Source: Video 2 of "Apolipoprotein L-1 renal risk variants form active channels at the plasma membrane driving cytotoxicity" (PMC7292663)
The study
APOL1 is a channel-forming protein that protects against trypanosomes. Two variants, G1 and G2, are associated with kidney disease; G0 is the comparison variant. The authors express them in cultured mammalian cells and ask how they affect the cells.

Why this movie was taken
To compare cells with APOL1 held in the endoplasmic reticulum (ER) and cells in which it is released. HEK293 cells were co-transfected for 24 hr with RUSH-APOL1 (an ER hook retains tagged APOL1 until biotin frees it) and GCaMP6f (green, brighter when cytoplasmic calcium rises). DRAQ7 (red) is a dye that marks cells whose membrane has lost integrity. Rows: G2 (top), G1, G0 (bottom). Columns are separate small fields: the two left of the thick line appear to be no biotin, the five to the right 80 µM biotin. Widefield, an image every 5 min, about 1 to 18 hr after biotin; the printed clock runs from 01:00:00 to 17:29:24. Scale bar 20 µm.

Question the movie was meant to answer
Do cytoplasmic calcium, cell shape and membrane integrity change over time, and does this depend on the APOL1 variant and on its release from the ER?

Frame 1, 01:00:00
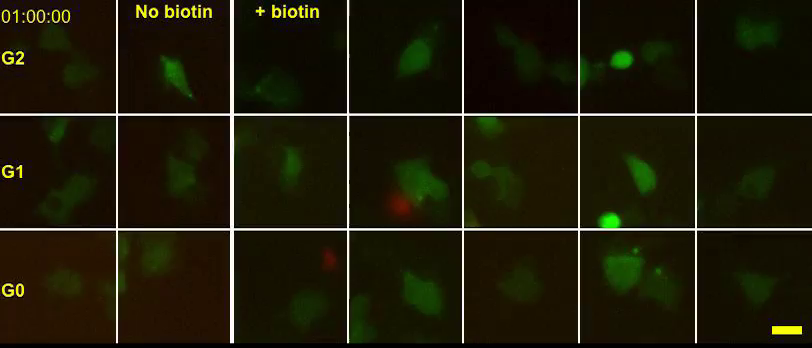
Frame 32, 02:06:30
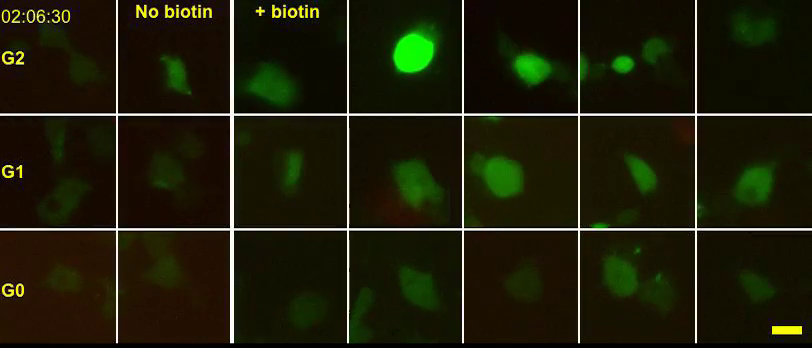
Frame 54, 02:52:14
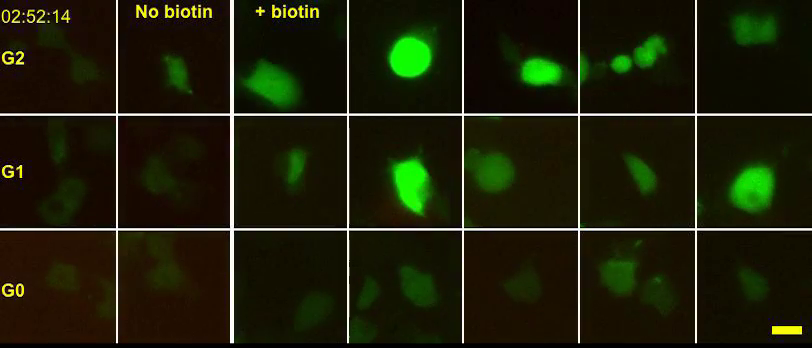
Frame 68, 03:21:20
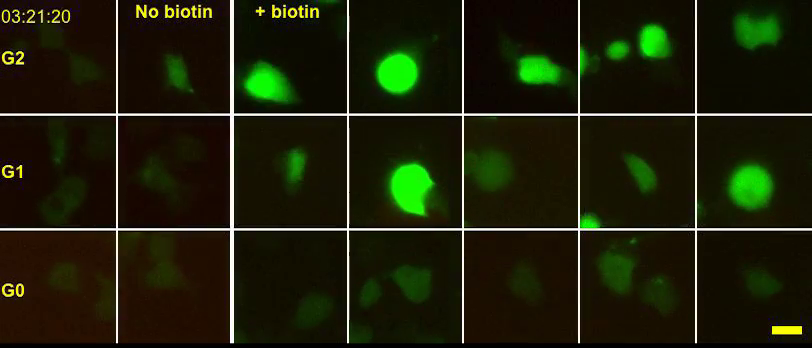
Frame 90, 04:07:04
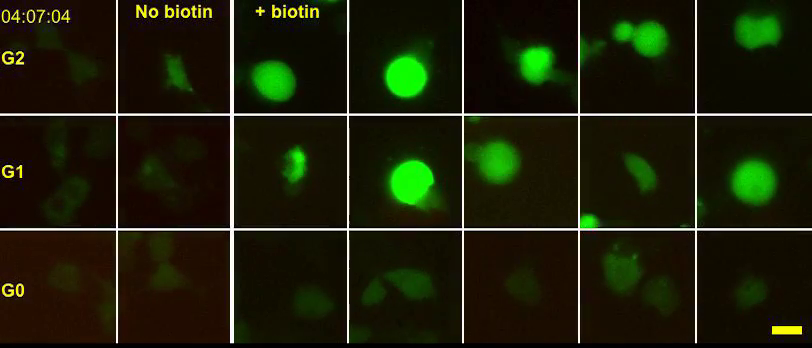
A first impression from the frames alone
A small, compact, high-calcium G2 cell seems to survive the whole movie while large spheres burst. This cell is already round and very bright at 1:00, earlier than nearly all others. A small round bright cell of similar size is present in that field in almost every sheet to 17:29, without DRAQ7, while a large sphere beside it and one at the field edge disappear. If it is the same cell, more than 16 hr of high GCaMP6f is not lethal in itself, and swelling rather than calcium level may predict lysis. Identity across crowded frames is not certain.

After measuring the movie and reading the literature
Small bright round cell outlives swelling neighbours
One small round bright cell (1 of 1 followed) stays intact for the whole 16.5-hour movie while swollen neighbours burst, but it was bright from the start and changed little, so the movie cannot show that its calcium was high, and it is more likely a bystander than proof that high calcium is harmless.

Two tests the idea needs cannot be run on these files: calcium measured independently of indicator amount, and APOL1 level in the same cell. What follows is therefore an observation on one cell, with its cause inferred.

The observation holds. Every second frame is a duplicate, leaving about 238 distinct images, and the small round G2 cell can be followed through all of them. Automatic linking jumped 10-20 pixels between frames 61 and 91, but viewing those frames shows the same cell wobbling with no second candidate. It touches the swollen neighbour, which bursts between frames 319 and 321, and remains. It never takes up DRAQ7: red excess is at most about 2 grey levels per time bin, against 80-100 at the burst neighbour's nucleus.

The inference is weaker. GCaMP6f brightness mixes calcium with indicator amount and cell thickness. The neighbour rose from 43 to at least 252 grey levels and swelled to 20-25 µm. The small cell was already at 171, rose at most about 1.4-fold, and ended slightly smaller. That rise is real and unexplained, but no clear influx event was seen to be survived.

In Video 3, 2 of 2 G1 fields without biotin hold a bright compact cell at the start and at 12 hr. This shows that the look does not need biotin. It is limited support: these are CHO cells, they were sampled rather than linked, one grew 37% in area, and the hook leaks. No such cell starts in 0 of 6 no-biotin fields of Video 2, and crude linking in Video 5 kept only 21 of 84 compact objects. A strongly labelled rounded cell that did not join the response is the best explanation (about 65%); a dying cell with intact membrane or truly high calcium remains possible.

Size does track loss in part. Ten of 10 hand-picked bright cells were at least 14.4 µm before losing green; two of three that persisted were about 9 µm, as the first reader would expect, but the third was 17.3 µm. One cell began at 8.9 µm, grew and burst. Swelling belongs to the response itself, so this does not separate volume from calcium.

The paper describes influx, swelling, then lysis, with only 20% death at 24 hr. It reports that lower sodium reduces death, with influx unaffected according to the Video 5 legend, but also that lower calcium reduces death. Its all-cell traces stop at 6 hr and are normalised. A later paper places monovalent cation transport upstream of swelling. What is left as new is one unreported long-lived bright cell; the broader claim is not supported.

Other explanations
1. First reader's reading: truly high calcium for >16 h without swelling: ~18%. For: intact and bright throughout; two compact G1 cells with biotin also bright at the end (17.3 and 9.3 µm). Against: no rise from a resting state seen; no ratio; same look in unreleased fields.
2. Shrunken or dying cell with intact membrane: ~14%. For: 263 to 233 px. Against: no fragmentation in 16 h; no nuclear or caspase marker to test it.
3. Several cells passing the position: ~2%; against, checks.
4. Duplicated frames or saturation: ~1%; duplicates are only pairwise and the cell moves.
Size predicts lysis: 10 of 10 lost cells >=14.4 µm, 2 of 3 persisting cells ~9 µm, 1 of 3 at 17.3 µm. The trend favours the first reader, but cells were hand-picked and swelling is part of the response, so calcium and volume are not separated. The regression it needs (ratiometric calcium, volume, APOL1 level, many cells) cannot be run on these files.

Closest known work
Nearest: PMC7292663 (source, opened). Same: influx, swelling, lysis; sodium and calcium both contribute; most cells survive. Differs: no account of this cell, nor of size against calcium in survivors, in the passages read. Left as new: one unreported long-lived bright cell, cause unknown.
PMC10904047 (opened, passages): T-REx-293; channel blocker VX-147 prevents swelling and death, placing cation transport upstream; attributes calcium to ER stores. No single-cell survivor analysis in the passages read.
PMC10866943, PMC7948812: abstract openings only. The first links toxicity to surface expression, consistent with low-surface survivors.
Five searches returned no report of compact bright G2 survivors.

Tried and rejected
Identity swap (rejected by frame-by-frame viewing); DRAQ7 missed by the channel (rejected, neighbour gives 80-100); clean size threshold for lysis (fails, 17.3 µm cell persists); whole-movie watershed tracks broke at contacts, orientation only; Video 5 counts (21 of 84) too coarse for a claim. Cannot be run: calcium calibration, APOL1 level, death-mode marker.

